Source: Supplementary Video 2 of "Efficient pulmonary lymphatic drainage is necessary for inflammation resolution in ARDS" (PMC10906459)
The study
The authors use mouse models of sepsis, induced by LPS or by cecal ligation and puncture, and image lymphatic drainage in living animals, in the skin and in the lung. They also test what VEGF-C156S, a ligand of the lymphatic receptor VEGFR-3, does to it.

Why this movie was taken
It is a lymphangiography of superficial lymphatic vessels in the skin of a septic mouse, 24 h after 10 mg/kg LPS; a companion movie shows a control mouse. The anaesthetised mouse lies on a 37°C surface. 70 kDa FITC-labelled dextran (green) is injected under the skin of the footpad, and the skin of the iliac fossa is filmed by intravital multiphoton microscopy (25x water-dipping objective, 900 nm excitation, 495-540 nm emission). Green reports the dextran tracer channel. There is one panel, with printed labels "Sepsis" and "lymphatic flow" and two white arrows; the paper does not say exactly what each arrow marks. The dark structures are not identified. Frame interval, duration and scale are not given.

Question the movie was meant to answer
How does the fluorescent tracer behave over time in the superficial lymphatic vessels of a septic mouse?

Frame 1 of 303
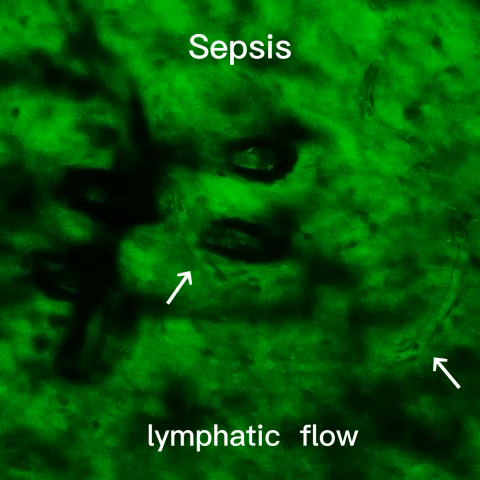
The skin's lymphatics are the drain for interstitial fluid and macromolecules. Blind-ended capillaries take these up through flap-like junctions between endothelial cells, then pass them to collecting vessels, where valves and, in many collectors, rhythmic muscle contraction drive lymph toward the nodes. A 70 kDa dextran is too large to re-enter blood capillaries readily, so tracer injected in the footpad should travel mainly by lymph, and in a healthy vessel it would be expected to stay largely in the lumen. The experiment asks whether that holds 24 h after LPS, when inflammation can loosen endothelial junctions, load the tissue with fluid and weaken pumping.

At the start, signal already fills the dermal tissue between the dark structures in a patchy haze, and no sharply bounded, brightly filled lymphatic stands out. This would fit tracer spread through the interstitium, by lymphatic leak or poor clearance, but tissue autofluorescence or out-of-focus signal could contribute, and one frame cannot separate them. Near the arrow at the far side, a faint, narrow, curved double contour may be a small vessel, barely brighter than its surroundings. The dark ovals with dimly fluorescent cores are probably hair follicles around their shafts, which exclude dextran. Flow cannot be judged yet.

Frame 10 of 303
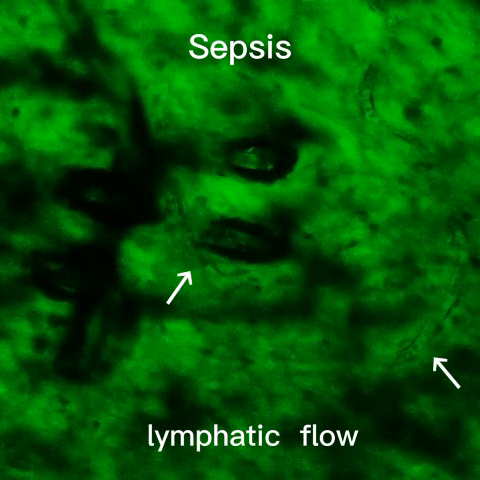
The dermal tracer pool stays still over this interval. The patchy haze between the follicles keeps its pattern and brightness, with no front of dextran advancing and no lymphatic filling or emptying, so any spread into the interstitium came before this interval or is too slow to see here.

Movement is confined to a few narrow tracks, and it is brisk. In the curved double contour by the far arrow, in a second short curved segment nearer the upper follicle, and beside the near arrow, dark gaps and streaks are replaced in two abrupt steps. Beside the lower follicle, a dark rod and then a beaded line appear in a path that began pale. This strengthens the earlier reading of the curved contour as a vessel: unlabelled cells are probably passing through it and displacing fluorescent fluid. The tracks are much narrower than the follicles, so they could be blood capillaries carrying red cells rather than lymphatics, despite the printed label. The contents change too much between steps to give a direction or speed.

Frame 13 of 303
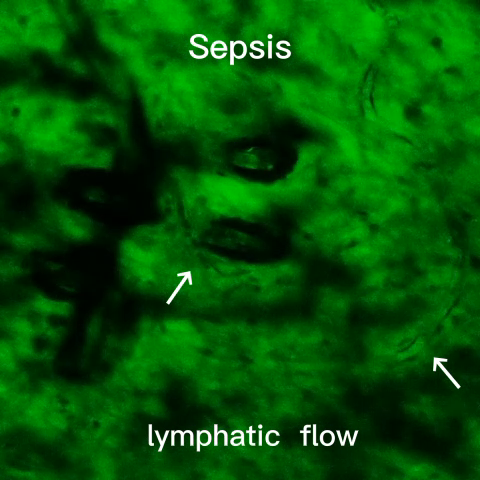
The narrow vessels are still carrying moving contents, while the dermal tracer pool around them neither spreads nor clears. In the short curved segment beyond the upper follicle, small dark gaps in the lumen hold for most of the interval, then give way in one step to a more even fluorescent column edged by dark lines. Unlabelled cells have probably moved on and fluid now fills that stretch. The segment keeps its course and shows no clear narrowing, so nothing here suggests a pumping contraction.

The other tracks change at the same step: the top of the far curved vessel fills with dark material and loses its paler core, and a thin dark line beside the lower follicle, above the near arrow, becomes more continuous. The video repeats each image, so sharing a step means only that these changes fall between the same two moments. The far vessel's contents are replaced almost completely between them, however, so material is moving quickly relative to the imaging. Red cells in blood capillaries remain a plausible source, and direction is still unreadable.

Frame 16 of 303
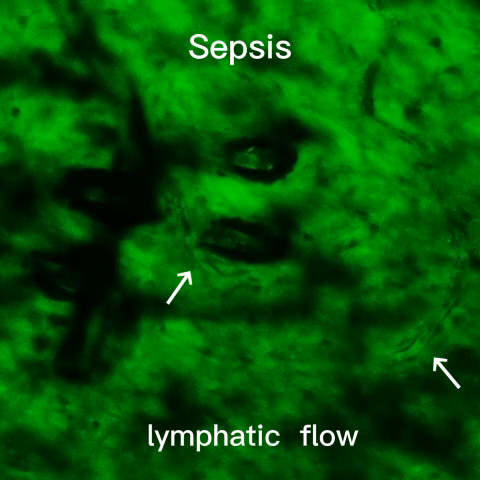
The short curved vessel beyond the upper follicle, which carried mostly fluorescent fluid, now holds something that excludes the tracer. Its lumen has a pale core and dark edges, then in one step is dark across its whole width over most of the visible length. The vessel keeps its course and shows no obvious narrowing, and the tissue around it is unchanged, so contraction or a focus shift is unlikely. A train of tightly packed red cells or one elongated leukocyte has probably moved in. A thin dark line now joins its lower end to the streak beyond, suggesting one continuous vessel.

At the same step, the line beside the lower follicle shortens and breaks into granules, and the dark material at the top of the far vessel gives way to a speckled core with dark streaks lower down. All three vessels are therefore turning over their contents during the same brief period. This crowded traffic strengthens the blood-capillary reading, though lymph-borne cells are not excluded. The dermal tracer pool neither spreads nor clears, and flow direction remains unreadable.

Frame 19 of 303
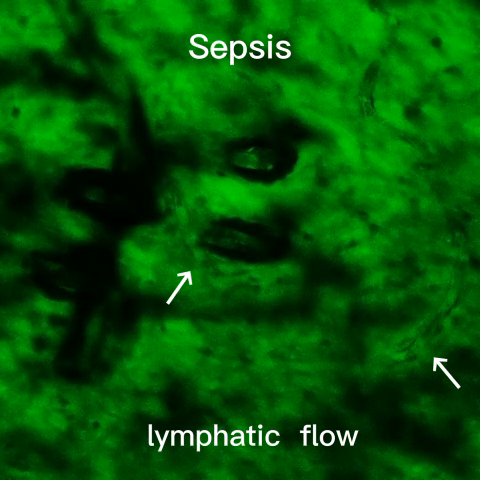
The plug of tracer-excluding material in the short curved vessel is transient. Its dark column holds unchanged, then in one step breaks into speckles and short dark lines, mostly toward the lower end, while the upper part stays fairly dark. The vessel keeps its course, so its contents have probably moved on or spaced out, with fluorescent fluid or signal showing between them. This argues against a firmly lodged leukocyte and favours a passing train of cells, probably red cells, though lymph-borne cells remain possible.

At the same step, the dark line beside the lower follicle largely disappears, leaving a pale path, and a dark cluster forms in the lower part of the far vessel, just above its arrow. Changes fall at every third frame because the video repeats images, so the plug was seen in only one distinct image. The dermal tracer pool stays put, with no sign of clearance.

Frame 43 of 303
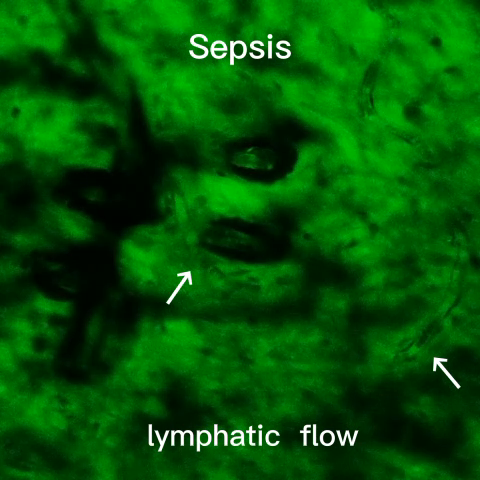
Traffic in the far curved vessel has slowed to a creep. The dark cluster above its arrow stays in view through the interval and changes little enough between images to be followed: it first slips back toward the vessel's upper end, then moves toward the arrow again and tightens into a compact, elongated dark body by the end. The upper stretch keeps a paler core between thin dark edges. A pack of cells is probably shuttling with little net flow, rather than successive groups streaming through. The vessel shows no clear narrowing, so pumping is not evident.

The vessel beside the lower follicle moves in the opposite sense along its path: the dark edge above its pale stretch edges down past the follicle's near end, then withdraws as the far pack advances. The same small pressure changes may be acting on both.

The short curved vessel behaves differently. Its contents are replaced between images and it ends with a pale core between dark lines. Blood capillaries carrying red cells remain a plausible identity for all three.

The dermal tracer pool is essentially unchanged, so there is no visible local clearance over this interval.

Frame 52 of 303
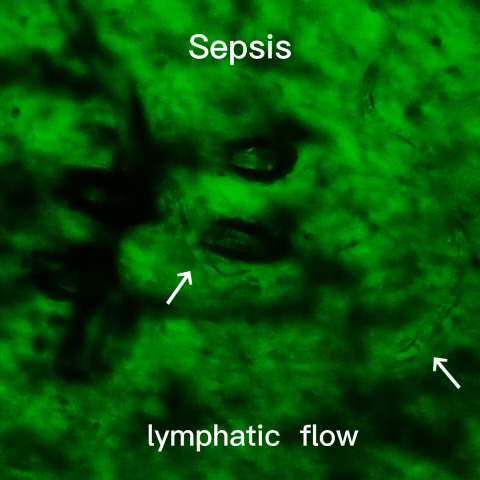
The stalled pack in the far curved vessel is flushed out. The compact dark body holds its place at first, shifts and loosens, and is then gone by the last image, with the lumen mostly at tissue brightness between thin dark edges and broken specks farther up. It had therefore held there without being permanently lodged, which argues against a firm clot or a fixed adherent leukocyte.

The vessel beside the lower follicle changes at the same time. Its pale path past the follicle's near end fills with a dark rod in the last image, and a thin curved line passes below the follicle on the same course. Both vessels therefore start moving together after the lull, as expected if they are in series or share a driving pressure. The surrounding tissue does not shift, so tissue movement is an unlikely cause. The short vessel's upper stretch stays fairly dark, without an equally abrupt change yet.

The dermal tracer pool stays unchanged, so the moving cells give no evidence of tracer clearance. The contents of the last image no longer match those before, so the direction of this flush is unreadable.

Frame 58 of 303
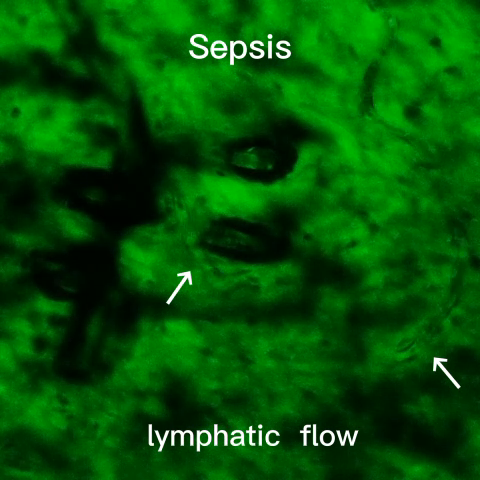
All the visible vessels are turning over their contents again, in a second brief burst. The top of the far curved vessel fills with a dark column, and one image later that material lies farther along its course. At this last step the short curved vessel, which had cleared to a pale core between dark edges, is packed dark across most of its width, with no clear narrowing or change of course. The same order was seen in the first burst: the far vessel's top darkens, then the short vessel plugs. Refilling favours intermittent trains of cells, probably red cells, over a lodged cell or a clot.

With the column, a thin dark line again runs from the short vessel's lower end toward the streak beyond, which supports one continuous channel there. The dark rod beside the lower follicle persists as granules, then clears as the short vessel fills.

A shared surge of pressure would explain why the vessels become active together, though nothing in the movie reports its cause. The dermal tracer pool neither spreads nor clears, and the images are too widely spaced in time to reveal direction during the burst.

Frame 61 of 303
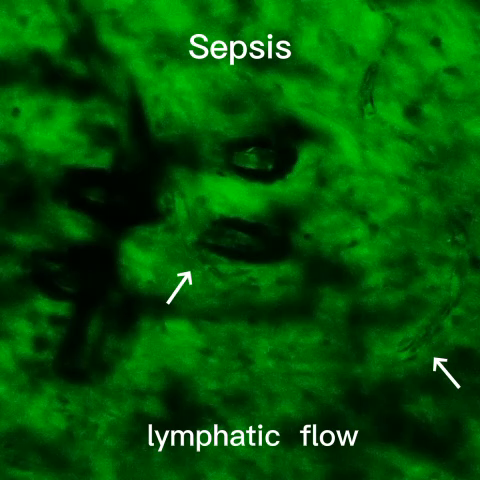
The short curved vessel beyond the upper follicle has lost its second plug within one distinct image. Its dark column holds unchanged, then opens into a pale core between dark edges, ending below in a small bright gap framed by dark material. Tracer-excluding cells have probably moved on or spread apart, letting fluorescent fluid or signal show between them. The thin line running from its lower end fades at the same step. Because this line has come and gone with the column, it probably marks cells in a connecting channel rather than a fixed wall or fibre.

Meanwhile, new material arrives in the other two vessels. The far vessel's lower stretch fills with parallel dark streaks near the arrow, and dark segments appear beneath the lower follicle while the path past its near end turns pale. Cells have probably been delivered to both places by the burst now ending.

The dermal tracer pool stays put. This single update supports intermittent cell traffic, but gives no flow direction and no evidence of lymphatic clearance.

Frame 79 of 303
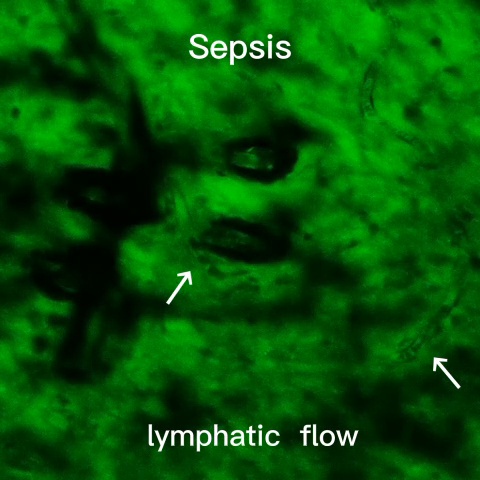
Flow in the far curved vessel and in the vessel beside the lower follicle has nearly stopped. The streaks near the far arrow settle into a row of small dark bodies that stays recognisable from image to image and only creeps toward the arrow, with fluorescent fluid or signal between the bodies. Beneath the lower follicle, the dark segments hold their order and advance slowly toward the follicle's near end, where the path darkens. Small, closely spaced bodies favour red cells in a blood capillary, though clustered lymph-borne cells are still possible.

The short curved vessel shows what continuing flow looks like at this imaging rate. It keeps a pale, granular core between dark edges without a full plug, and its contents and the streak beyond its lower end are largely replaced between images. The slowing is therefore local, not a failure of perfusion across the field.

The dermal tracer pool neither spreads nor clears. What halts the two vessels is not visible; a downstream obstruction or too little driving pressure would both fit.

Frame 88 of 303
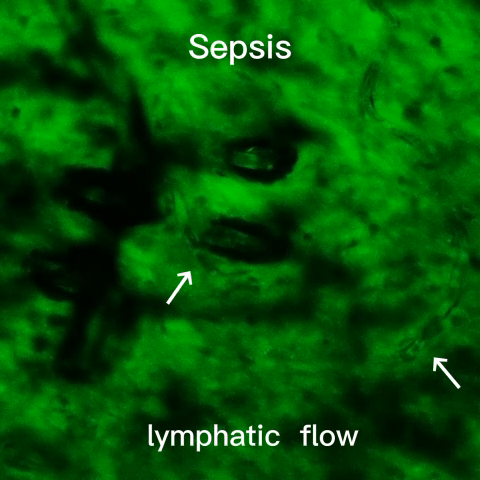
The two slowed vessels advance together by one small jerk and then stop again. In the far curved vessel, the pack above the arrow shifts toward it by less than the vessel's width and closes into a compact dark patch. At the same step, the dark material under the lower follicle moves up past the follicle's near end, which is why the line there sharpens. Their upper and lower neighbours keep their order, so the same cells have moved a short way and few, if any, have passed through.

Matching movement in two vessels suggests that they are coupled. They may be one channel whose middle stretch lies outside the focal plane, with contents heading from the far vessel under the follicle and up past its near end, or they may feel one pressure change. The first reading would give a direction, but one jerk cannot settle it.

The short vessel darkens and shows parallel streaks without a lasting plug. The dermal tracer pool neither spreads nor clears, so lymphatic drainage remains undemonstrated.

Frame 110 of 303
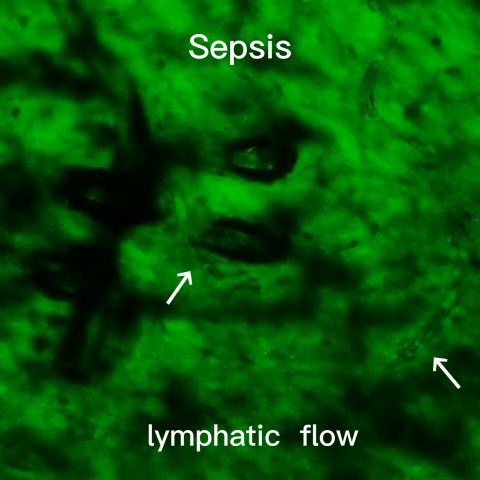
The stalled contents of the far vessel drift backward, away from the arrow, before steadying. The compact dark patch stays in the lower stretch throughout, with a second smaller dark body and a bright gap above it, and all of them shift together by less than a vessel width. In the vessel beside the lower follicle, the dark train retreats from the near end toward the stretch beneath the follicle at the same time. Mirrored retreat in both strengthens the idea that they belong to one channel, or at least share one pressure, and shows that the packs can still slide and are not stuck to the wall.

Reversal is also informative about valves: if this is a lymphatic, no competent valve is stopping the small backflow between these points. Sluggish reversal would equally suit a blood capillary with almost no pressure difference across it.

The short vessel keeps a dark, granular lumen and does not plug. The dermal tracer pool neither spreads nor clears, so neither its drainage nor leak into it can be seen.

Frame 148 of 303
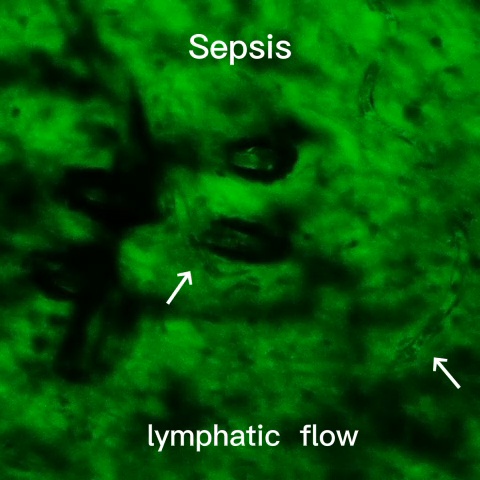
Flow in the far vessel stays nearly stopped for the whole of this interval. The dark pack above the arrow, the bright gap above it and the smaller dark body beyond keep their order and spacing, and only rock to and fro by a fraction of the vessel's width. The train beside the lower follicle rocks with them, always in the opposite sense along its path. Cells caught in such a column would deliver little fresh blood, or move little lymph, whichever the vessel carries. The rocking shows that fluctuating pressure still reaches them; breathing or vessel-wall tone are possible sources, but neither is reported here.

The short curved vessel passes through paler and darker states, and the streak beyond its lower end breaks up and re-forms, so a neighbouring channel is still turning over its contents. Capillaries with stopped or intermittent flow lying close to well-perfused ones are typical of sepsis in other work (PMC3224481). This mixture fits that, but the movie alone cannot assign it to sepsis.

The dermal tracer pool keeps its pattern and brightness. Slow drainage balanced by fresh tracer from the footpad would look the same.

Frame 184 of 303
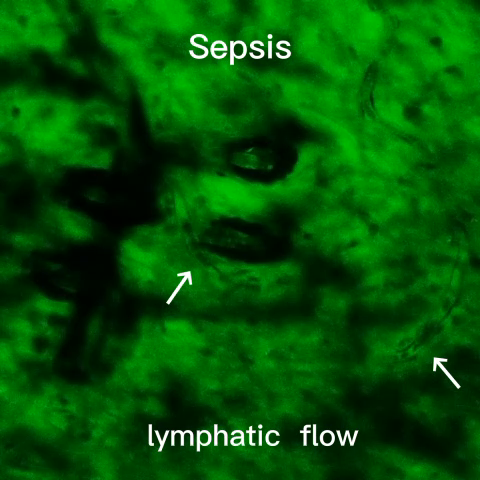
The stalled column edges forward. In the far vessel, the dark pack above the arrow and the smaller body behind it creep toward the arrow by about one vessel width in all, while the stretch above clears to a pale core between thin edges. Beside the lower follicle, the front of the dark train pushes farther past the near end, forming the long curved line by the near arrow, and the segments beneath thin out. These are parts of one curved path, so the train has moved along it; no switch between branches is needed.

The forward steps in the two vessels continue to coincide. If they are one channel, net movement runs from the far vessel, under the follicle and up past its near end, though far too slowly to count as working flow.

Some gaps in the far lumen are brighter than nearby tissue, so the lumen itself probably holds fluorescent fluid. This could be lymph, or plasma carrying dextran that has already reached the blood. The short vessel stays partly dark and keeps changing. The dermal tracer pool shows no net spread or clearance.

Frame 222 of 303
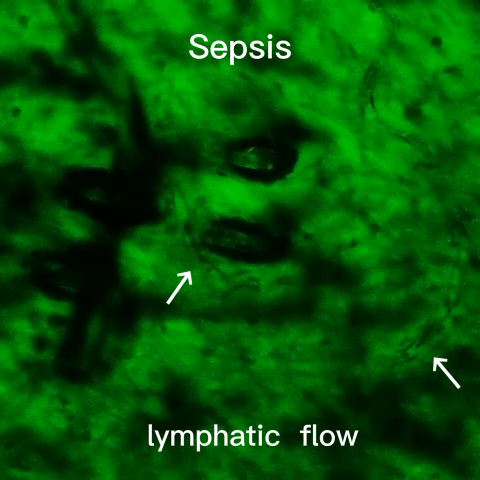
The far vessel remains blocked or stagnant about three-quarters of the way through. The compact dark pack above the arrow holds its place, and the bright gap just beyond it persists. Early in the interval its contents hardly move; later they rock more widely, with a retreat followed by a forward jerk near the end. The train beside the lower follicle makes the same movements in mirror image, advancing past the near end when the far pack moves toward its arrow and slipping back beneath the follicle when it retreats. This has now held through many reversals, so one channel running out of focus between the two arrows is the simplest explanation, though two vessels sharing a pressure source would also fit.

The wider rocking means the driving pressure is fluctuating more strongly, or resistance is falling, but the pack is still not released. The short vessel stays partly dark and becomes more changeable toward the end.

The dermal tracer pool shows no net spread or clearance around the stagnant column, but slow or balanced drainage cannot be excluded.

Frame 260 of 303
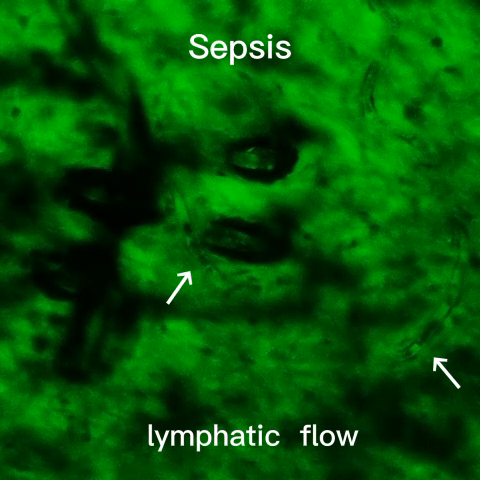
The stagnant column lurches but does not clear. After a further small advance, the far vessel's contents jump backward by about one vessel width in a single image, and the train beside the lower follicle slides the opposite way along its own path at the same step. Both then creep back over the following images, so the pack above the far arrow ends close to where it began, with the bright gap at its lower end. The short vessel also changes sharply around the lurch and again soon after, turning paler without narrowing, so a field-wide pressure change is probable. No contraction of any vessel is seen.

The lower follicle's two dark stretches, past its near end and beneath it, persist together because they are parts of the same train.

The recurring bright gap supports fluorescent fluid in the far lumen, with tracer-excluding cells, probably red cells, packed beside it. That fluid could be plasma or lymph. The dermal tracer pool keeps its pattern and brightness, without visible net removal.

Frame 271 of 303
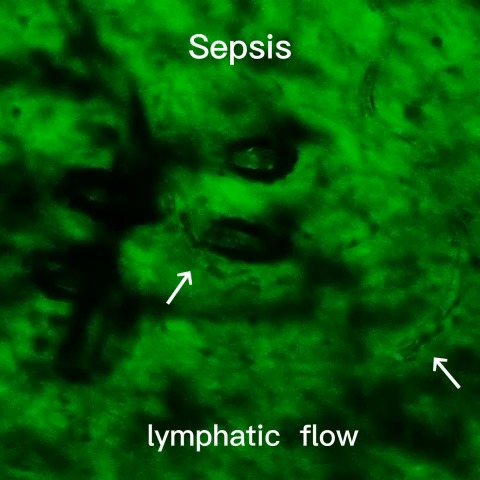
The stagnant column begins to move forward in earnest. Over four successive images the far vessel's dark pack advances past its long-held position toward the arrow by more than a vessel width and stretches into a chain of smaller bodies, while the lumen behind it turns pale. Beside the lower follicle, the dark train pushes well past the near end at the same pace and thickens into a distinct beaded track, and a bright gap follows it up from beneath. Following fluid in both places shows that the whole column is shifting, and the shared advance again points from the far vessel, under the follicle and up past its near end.

The follicle edges stay equally sharp, so this is cell movement and not a focus change. The pack spreading out as it moves suggests loosely packed cells, probably red cells, more than a firm clot.

The short vessel keeps a pale core beside dark lines and does not plug or narrow. The dermal tracer pool shows no net spread or clearance.

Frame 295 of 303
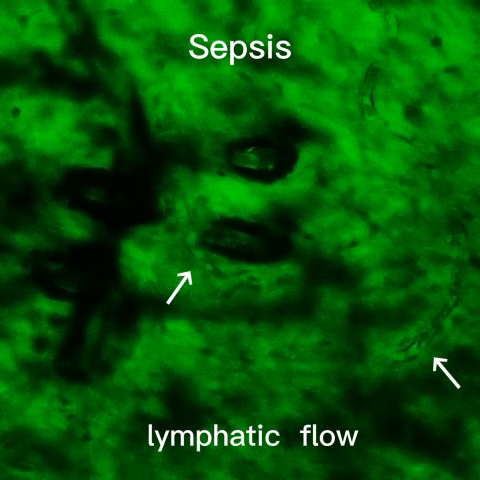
The long stagnation ends in a flush. Through most of the interval the far vessel's chain of bodies and the beaded train past the lower follicle's near end creep on and then almost stop. Near the end, the far vessel's contents jump back and dark bodies regroup above the arrow. In the last image the dark train past the follicle's near end and its neighbour beneath are gone, leaving a pale path with a small bright spot, while dark streaks are scattered along the far vessel. The two vessels start moving together once more, like the earlier bursts, so the column had been held up and was not permanently plugged.

The follicle edges and cores stay equally sharp, which rules out a focus change as the main cause. The short vessel changes little, with a pale core and a brighter gap low down, so this burst does not reach it visibly.

The dermal tracer pool again neither spreads nor clears. Release of the column brings no visible change in the surrounding dextran within this interval.

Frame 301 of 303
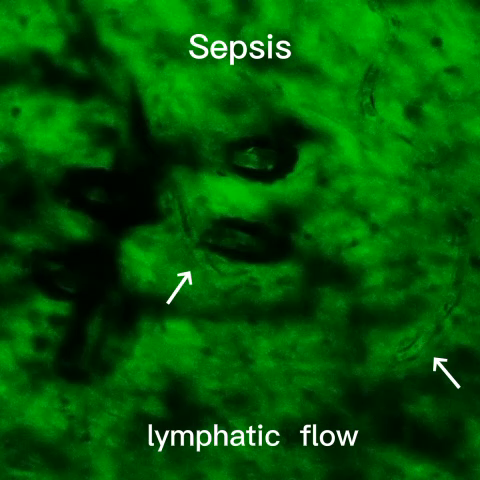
The burst continues, and both vessels now exchange their contents between images. Beside the lower follicle, the path stays pale for most of the interval, then a sharp dark line returns past the near end in one step, with the follicle edges equally sharp. Tracer-excluding cells, probably red cells, have most likely entered again. A thin curved line also sweeps beneath the follicle from the same end, following the single curved course along which the earlier train crept.

In the far vessel, the scattered dark streaks give way to a paler lumen with fine lines near the arrow. The stagnant pack has not re-formed there. The contents no longer match from one image to the next, as in the two earlier bursts, so direction cannot be read now. The short vessel keeps a pale core between dark edges, without narrowing.

The dermal tracer pool still neither spreads nor clears. Flow in these small vessels is stop-and-go, and its identity as blood or lymph is unproven.

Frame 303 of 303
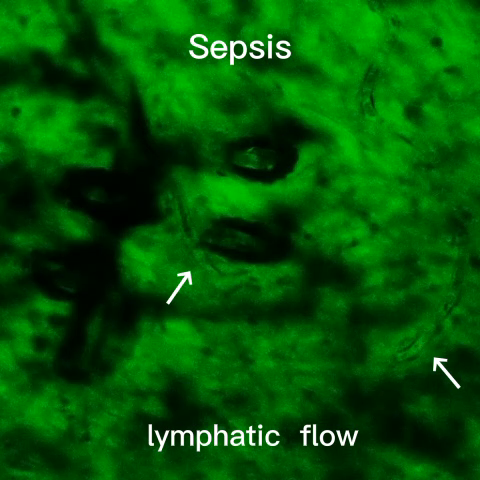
The tissue shows no visible change over these last frames. The vessel beside the lower follicle keeps its dark line past the near end, the far vessel its fine lines around a paler lumen, and the short vessel its pale core, while the dermal tracer pool holds its pattern and brightness. Because the video repeats images, this is one moment shown three times, so it is not evidence that cell traffic has stopped.

It also means the final refilling beside the follicle rests on a single distinct image, and whether flow is restored or about to stall again is unknown. The movie ends during a burst of turnover after a long stagnation, amid a tracer pool with no visible drainage. That fits obstructed flow and poor clearance in septic skin, but does not prove a lymphatic obstruction, because the vessels may be blood capillaries and slow or balanced drainage would look the same.

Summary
Lymphatics drain interstitial fluid and macromolecules, so dextran from the footpad should travel mainly inside them. In this septic skin, diffuse signal fills the dermis between probable hair follicles from frame 1, and its pattern holds to frame 303 with brightness changing by only about 2%. No vessel visibly contracts.

Activity is confined to narrow vessels holding tracer-excluding material, probably red cells, and it is stop-and-go. Contents are swept through in bursts at about frames 7–19, 49–61 and 292–303. The short curved vessel is packed dark at 16 and again at 58, each time for one distinct image. Between bursts, the far vessel and the vessel beside the lower follicle nearly stop. The far pack forms at 19, creeps until 49 and is gone by 52. New contents then sit from about 61 to 292, with a compact pack above the far arrow from about 85 to 262 that only rocks and creeps. The short vessel keeps renewing its contents meanwhile. Images repeat three times each (101 distinct images) and the frame interval is unknown, so speeds cannot be given.

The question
The movie answers this partly. The tracer-channel signal forms a diffuse haze instead of a bright, bounded lymphatic column, and shows no clear spread or clearance (frames 1, 88, 222, 303). In the marked vessels the lumen is close to tissue brightness (about 0.8 to 1.2 times the flanking tissue), and movement is obstructed or stagnant for most of the movie (61–292).

The companion control movie looks different. A long column under its arrow stays about 1.4 to 1.5 times as bright as the flanking tissue, without dark plugs, while tissue patches brighten by about 16–24% over 141 frames. Tracer therefore seems to fill a channel and keep arriving there. Moving contents are hard to see in that column, however, and the time base, depth and display settings may differ, so one movie of each kind cannot establish an effect of sepsis. The septic haze also does not show leak happening, because it is present from the start, and the control has a haze too. Slow or balanced drainage would look the same, and the vessels may be blood capillaries.

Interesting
1. Contents of the far vessel and of the vessel beside the lower follicle move in mirror image, image by image, through dozens of reversals (frames 64–290; rank correlation about −0.8). The two arrows may therefore mark one channel that leaves the focal plane between them, with net creep from the far vessel under the follicle and up past its near end. A shared pressure source is the alternative. I am confident of the coupling and moderately confident of one channel. A depth stack would decide.

2. Flow stalls in one path while the short vessel nearby keeps turning over. Stopped capillaries beside perfused ones are typical of sepsis (PMC3224481), but lymphatics also run along mouse hair follicles (PMC6769427), so identity matters. The rocking argues against a fixed clot. Labelled red cells, an intravenous second-colour dextran and LYVE-1 labelling, in septic and control mice, would test it.

3. The bursts involve several vessels together, and in the first two the far vessel's top darkens one image before the short vessel plugs (13 then 16, 55 then 58). A common pressure change, from breathing, body movement or vessel tone, could drive them. Confidence in the timing is good, but in the cause low. Recording respiration and local vessel diameter alongside would help.

4. The septic haze keeps its fine pattern throughout. Dextran may be trapped in matrix or taken up by macrophages, may exchange freely within a fixed structure, or the signal may be partly autofluorescence. Imaging before injection and photobleaching recovery could separate these.

